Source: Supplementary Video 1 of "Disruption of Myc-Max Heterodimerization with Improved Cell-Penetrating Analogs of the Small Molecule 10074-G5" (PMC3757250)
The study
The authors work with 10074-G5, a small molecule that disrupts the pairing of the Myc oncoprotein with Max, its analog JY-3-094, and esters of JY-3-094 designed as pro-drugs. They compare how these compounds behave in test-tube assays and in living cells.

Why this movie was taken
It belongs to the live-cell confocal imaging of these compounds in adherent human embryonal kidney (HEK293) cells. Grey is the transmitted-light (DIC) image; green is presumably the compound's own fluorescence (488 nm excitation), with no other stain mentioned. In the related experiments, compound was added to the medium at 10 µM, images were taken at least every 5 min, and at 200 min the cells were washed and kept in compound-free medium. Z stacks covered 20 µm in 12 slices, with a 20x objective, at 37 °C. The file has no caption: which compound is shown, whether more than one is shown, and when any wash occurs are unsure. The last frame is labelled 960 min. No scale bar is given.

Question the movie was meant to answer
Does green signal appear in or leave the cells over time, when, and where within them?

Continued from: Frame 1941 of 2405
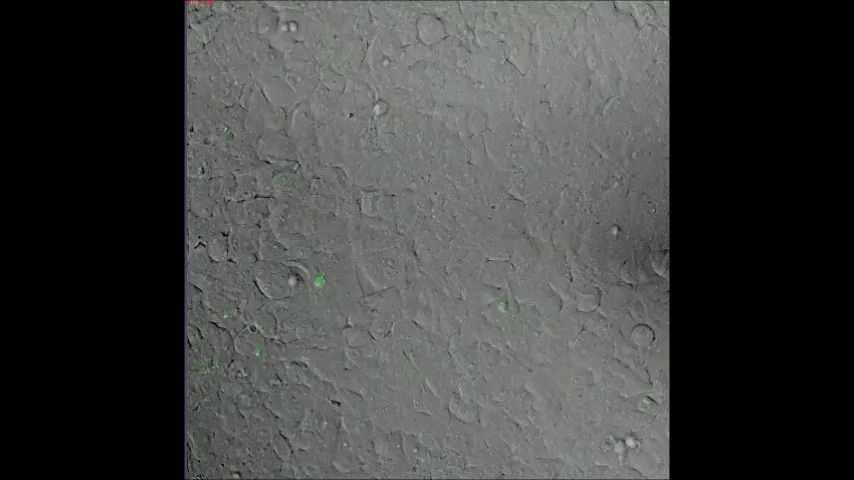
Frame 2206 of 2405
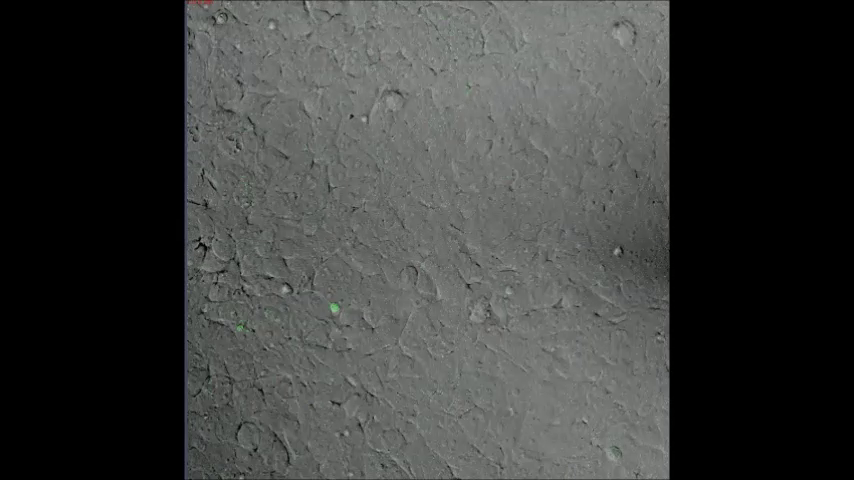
The HEK293 sheet remains closed and essentially clear of 3jc-91-2 past 660 min, so a large, slowly released store looks increasingly unlikely, although a dim remainder could go undetected.

Another cell divides. Near the second rounded body, a flat cell draws in from about 550 min, becomes a smooth ball by about 580 to 590 min, is furrowed into two equal lobes at 595 min, and both lobes flatten by about 615 min. Beside it, a rough, granular cell that appeared early persists, probably dying or breaking up, with only sparse, temporary signal. Division and probable death thus occur side by side, and dead material does not automatically fluoresce strongly.

The remaining bright sources thin out. The granular cluster among crowded cells shifts and disperses until it is barely detectable, and the second rounded body fades late, through compound loss, breakdown or movement out of focus. The body by the former gaps, by contrast, stays bright with only fluctuations as it drifts and becomes more compact. Because it first brightened during loading, tightly bound compound seems likelier than autofluorescence alone.

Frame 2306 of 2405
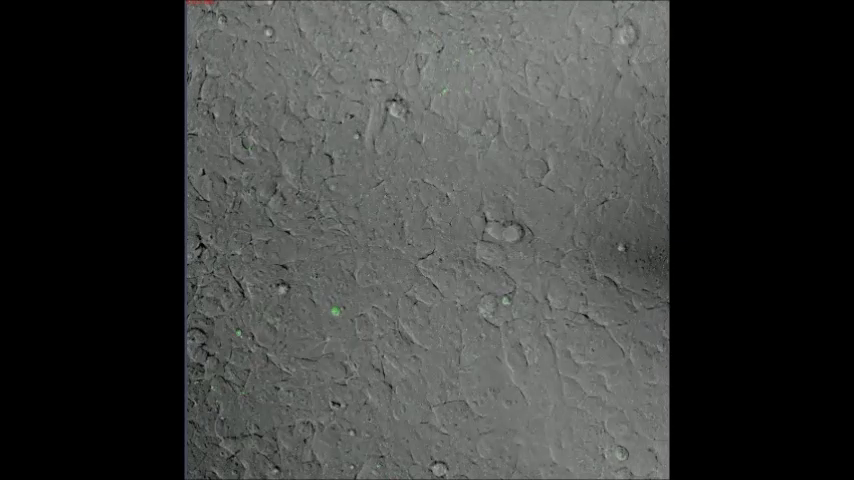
The HEK293 sheet stays closed and essentially clear of 3jc-91-2 past the 720 min mark, and another cell divides. Near the rough, granular cell, a smooth cell rounds up, stays round and sharply outlined from about 700 to 735 min, then becomes two touching rounded lobes at about 745 min. That sequence fits mitotic rounding followed by cytokinesis, like the divisions after removal before it, although these daughters have not yet spread apart. Cells therefore still cycle long after exposure. Since most compound had left, this does not show whether Myc–Max pairing was blocked while it was present.

The second rounded body, beside the granular cell, regains signal early and keeps it with fluctuations. Its earlier fading was thus more likely movement out of focus than compound loss or breakdown. The body by the former gaps remains bright, and a small compact source persists among the crowded cells, so lasting signal is still confined to a few bodies, probably dead material, rather than the healthy sheet.

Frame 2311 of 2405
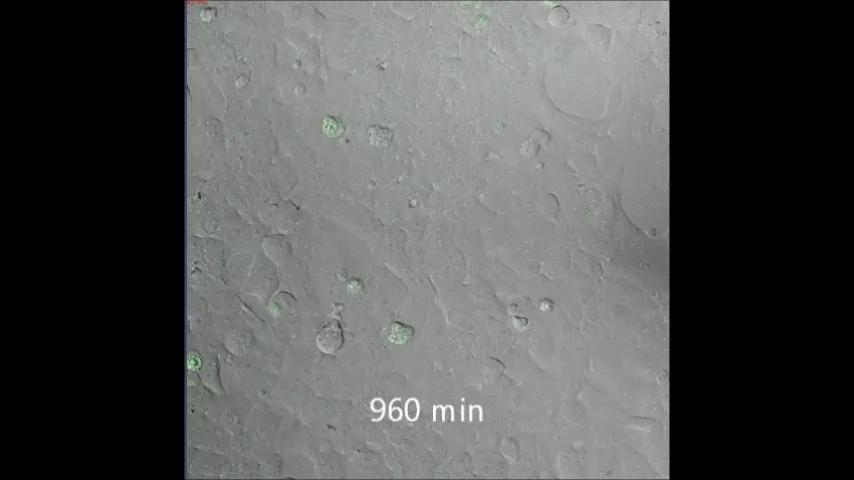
The HEK293 view labelled 960 min is the pre-dose image shown again, so it carries no information about the cells at that time. The same granular cells, smooth-edged gaps, bleb-like protrusions and small fluorescent body at the edge of one rounded cell sit in exactly the same places, whereas the view just before it shares none of them. The opening image also leads naturally into the 1 min view, which shares its gaps and several cells, so it belongs at the start rather than the end.

The sheet's dark appearance here therefore cannot be read as late clearance, its gaps cannot be read as late detachment, and the speckled granular cells cannot be read as late toxicity or retained compound. Their signal is what these cells carried before dosing, most likely autofluorescence. The last usable evidence for the living sheet remains the view past 720 min, where it was closed and clear.

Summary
Before dosing, the HEK293 sheet is dark apart from a few granular, probably dying cells. After 8 µM 3jc-91-2, described elsewhere as a 10074-G5 analog (PMC4599242), signal covers most cells by 1 min, too fast for endocytosis alone and best explained by passive partitioning into membranes and cell interiors. An apparent dip near 21 min tracks focus; signal then stays near its first level to 226 min, as if uptake balances loss or binding sites are filled. At washout the gradient reverses: about half the signal is gone in the view labelled 1 min, about three quarters by 6 min and about nine tenths by 31 min, and the living sheet is nearly clear before 120 min. Cells retract around washout and later reseal their gaps. Cells divide both while loaded (about 66 to 71 min and 186 to 196 min) and after removal (about 295, 595 and 745 min).

Two views are not independent time points. "Before remove, 0 min" is the 226 min image with altered contrast, and the view labelled 960 min is the pre-dose image repeated, so I disregard it as a late time point.

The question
The movie answers this partly. It clearly shows when signal enters and leaves: absent from the sheet at frame 211, widespread by frame 421 (1 min), maintained through frame 1096 (226 min), about halved at frame 1381 (1 min after removal) and nearly gone well before frame 1676. Cell detail is as sharp late in removal as during loading, so lost focus does not explain the clearing. Lasting signal is confined to a few bodies, probably dead material.

Where within cells is only partly answered. Signal is granular and sometimes clustered centrally with dim margins, suggesting membranes or organelles, but nuclear entry is unresolved. Display changes, bleaching and environment-sensitive fluorescence limit quantification. Ester hydrolysis and Myc–Max disruption are not tested, and 960 min cannot be judged.

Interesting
A small rounded body brightens gradually during loading (by frame 961) and stays bright long after the sheet clears, while its neighbour remains dim. It may be a dying cell or fragment whose exposed proteins or lipids bind compound tightly. Confidence is moderate for binding, low for death. Propidium iodide, annexin V and an undosed control would test this.

Cells retract around washout (frame 1381), one broad cell rounds up, blebs and respreads, and the gaps close by frame 1676. Medium exchange may cool or shear them and trigger reversible actomyosin contraction. I am confident of the retraction, not the cause. Mock washes, with and without a myosin inhibitor, would separate handling from compound.

Rounded cells split in two in loaded cells (frames 616 and 976 to 1006) and after removal (frames 1761, 2121 and 2301), so a few hours of exposure does not stop all mitosis. I am confident of the divisions, especially frames 1761 and 2121, but cells already committed to mitosis may not need Myc. Counting divisions against an undosed control, with longer exposure, would test this.

Living cells lose compound in a fast, then a slower phase (frames 1381 to 1676). The slower pool may sit in lipid-rich organelles or be released acid exported by transporters. Confidence is low, because early focus changes contribute. Organelle markers, transporter or esterase inhibitors, and mass spectrometry of cells and medium would discriminate.

